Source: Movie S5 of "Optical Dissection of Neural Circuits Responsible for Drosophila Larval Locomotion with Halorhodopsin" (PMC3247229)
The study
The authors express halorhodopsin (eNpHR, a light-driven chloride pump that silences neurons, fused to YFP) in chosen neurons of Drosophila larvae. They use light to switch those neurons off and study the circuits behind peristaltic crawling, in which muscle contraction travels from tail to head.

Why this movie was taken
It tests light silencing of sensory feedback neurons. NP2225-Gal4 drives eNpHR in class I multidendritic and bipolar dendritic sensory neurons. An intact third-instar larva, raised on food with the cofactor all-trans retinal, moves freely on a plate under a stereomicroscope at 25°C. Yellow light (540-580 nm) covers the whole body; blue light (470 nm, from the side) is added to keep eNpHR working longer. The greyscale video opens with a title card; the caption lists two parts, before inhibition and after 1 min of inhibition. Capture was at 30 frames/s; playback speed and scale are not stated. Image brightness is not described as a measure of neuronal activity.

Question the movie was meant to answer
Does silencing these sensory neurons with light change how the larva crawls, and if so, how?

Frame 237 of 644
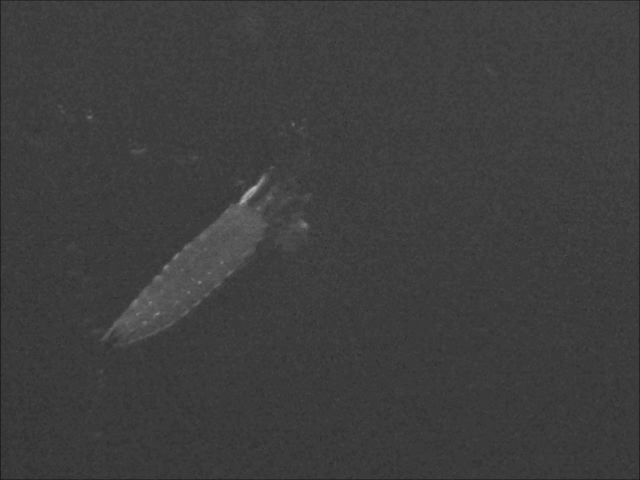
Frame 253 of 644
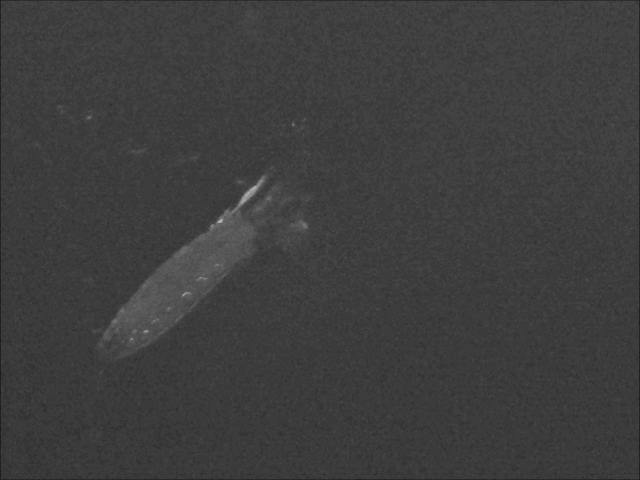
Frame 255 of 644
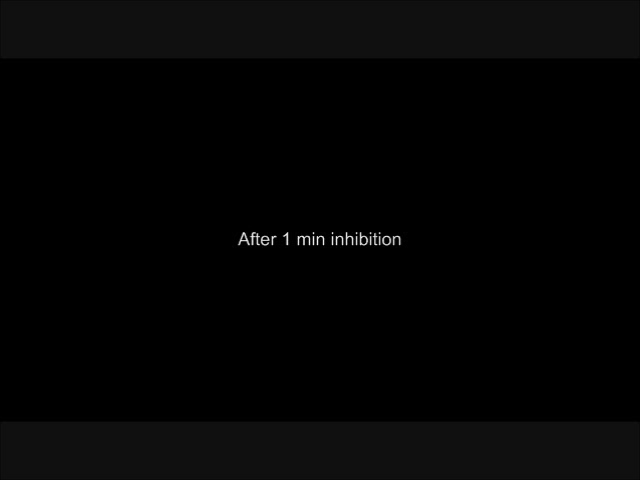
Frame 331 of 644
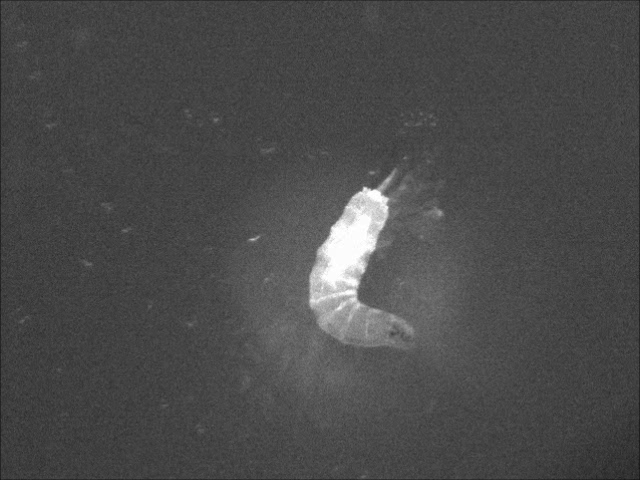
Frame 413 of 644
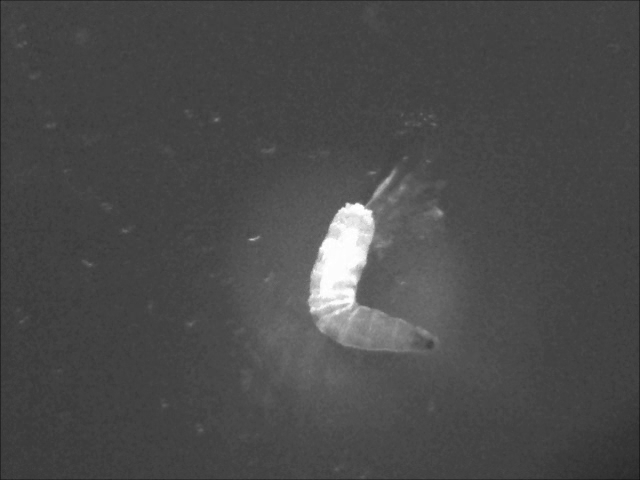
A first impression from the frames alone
The larva appears to have made almost no net progress between the two clips. The streak laid behind the tail in frames 221-253, the smear beside it and nearby specks reappear in frame 331 in the same mutual arrangement, with the whole field shifted sideways. Measured against these marks, the tail in frames 331-349 sits within roughly a tenth of a body length of where it was in frames 237-253; only the front has swung to a new heading. If the clips come from one trial and about a minute separates them, a baseline larva would have left the field many times over. Even the slow strides after the card (about 0.10-0.17 body length each, every 125 to >185 frames) should have carried it about a body length or more. Inference: the unseen minute may hold a near-complete arrest with turning, stronger than the slow crawling shown, followed by partial recovery as eNpHR loses activity, other proprioceptors compensate, or the larva adapts to light. Back-and-forth movement that cancels out is another option. The earlier notes treated this gap as uninformative.

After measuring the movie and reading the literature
Larva ended where it began, perhaps after wandering
Across an unseen gap of light exposure, one larva's tail ended within about a tenth of a body length of where it had been, while apparently new marks on the plate suggest, without proving, that it moved away and came back rather than simply stopping.

Two tests are missing: footage of the gap, and the same plate under this movie's exact lighting without a moving larva. What follows about the gap is therefore inference from one larva.

A larva crawling normally should leave this field within a minute. The first reader noticed that, across the 'After 1 min inhibition' card, it seems hardly to have moved. That is correct. Plate marks match between the clips after one rigid rotation and shift, with seed errors of 0.3-2.2 px. Against them the tail moved about 21 px, or 0.11 body length, between frames 253 and 331, and the front swung to a new direction. For comparison, the tail advances at about 10 body lengths per minute in the first clip and about 1.5 in the slow clip, if playback is real time. Straight crawling at even the slow rate cannot explain the position.

The suggested cause, near-complete arrest with turning, is not established. Of 25 strong plate marks in the shared field, 9 are absent or nearly absent from clip 1. Two lie 277-283 px from the earlier tail, clearly beyond a 190 px body; two are marginal; three are within reach of head sweeps; two lie behind the tail. A smear also looks new.

Could the added light have revealed old marks? Yellow light onset reveals none of 102 off-larva specks in S1, and a small brightness step, presumed light onset, none of 30 in S3. An arrested S3 larva adds none of 72 or 73 across its cards. But neither movie reproduces S5's optics, and several old marks near the tail changed contrast, one from 4.5 to 15.9. I leave this rival at about 20%.

I favour an excursion and return, about 50%. The two farthest marks lie nearly along the old heading and the tail lies on its own streak. Return by backward crawling is only about 30%: the backward part of the tail shift, about 12 px, is close to measurement error, and both S5 clips show only net forward progress. Blue light is known to evoke backward crawling (PMC7605633), and one S2 larva of another genotype moves its tail back under light. A hand nudge is possible because the plate was turned. The time between clip 1 and light onset is unknown.

The source paper plots only wave duration (Fig 4) and the passages read do not discuss displacement for this genotype. Light avoidance cannot be separated from loss of proprioception here. The observation is real and apparently unreported, but probably an ordinary behaviour; net displacement across a cut does not measure arrest.

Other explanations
1. New-looking marks are old dimples or food revealed by side blue light, the 4 deg turn or fluorescence (about 20%); arrest would then be open again. For: some old marks changed contrast, and no control matches S5's optics. Against: 0 of 102 and 0 of 30 revealed in S1 and S3; 0 of 4 strong upper-left marks new; distant old marks keep ratio near 1.
2. Near-complete arrest with turning, the first reader's lead (about 15%). For: tiny tail shift, turned head; 3 of 9 new marks, and perhaps the smear, are within anchored-head reach. Against: 2 of 9 are clearly out of reach and 2 of 9 behind the tail; S3's arrested larva adds none.
3. Experimenter nudged or replaced the larva when moving the plate (about 10%). For: plate was turned. Against: the tail landing on its own streak would be a coincidence.
4. Gap much shorter or longer than 1 min (about 5% as the main cause; true length unknown). Separate trials are excluded in practice by registration.

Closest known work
Nearest opened: PMC7605633 (passages): blue light on the head evokes backward crawling through class IV da neurons and Bolwig's organ. Same: the behaviour that would best explain a return. Differs: no silencing of class I/bd proprioceptors and no net-displacement measure under it. PMC3247229 (opened): slowed waves in this very experiment, no displacement. PMC6624193 (passages) and PMC3631234 (passages): silencing these sensory neurons slows crawling. PMC5507455 (abstract only): repeated head casts on entering light. Hughes and Thomas 2007, PMC1978164, could not be opened, so whether it already reports reversals or arrest is unchecked. Left as new: only that one NP2225 larva made almost no net progress across this cut, with possible traces of an excursion.

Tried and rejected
Pure translation: competing correlation peaks, resolved as a 3.9 deg rotation. Automatic larva masks included the streak in clip 1 and the halo in clip 2, so tails were re-measured and frame 253 picked by hand. Raw new-speck counts in a check (S1 onset 52 of 204, S1 light-off 7 of 144, S1 crawling 43 of 193, S3 crawling 27 of 77, S5 53 of 99) include larval body texture; they are not used as evidence either way, so there is no clean positive control for how many plate marks a crawling larva leaves. Marks left of clip 1's field were not counted. Specks at (454,336) and (464,344) are the larva's head. (418,124) sits at the 15% cut-off (10.5 vs 1.6) and was counted as old.

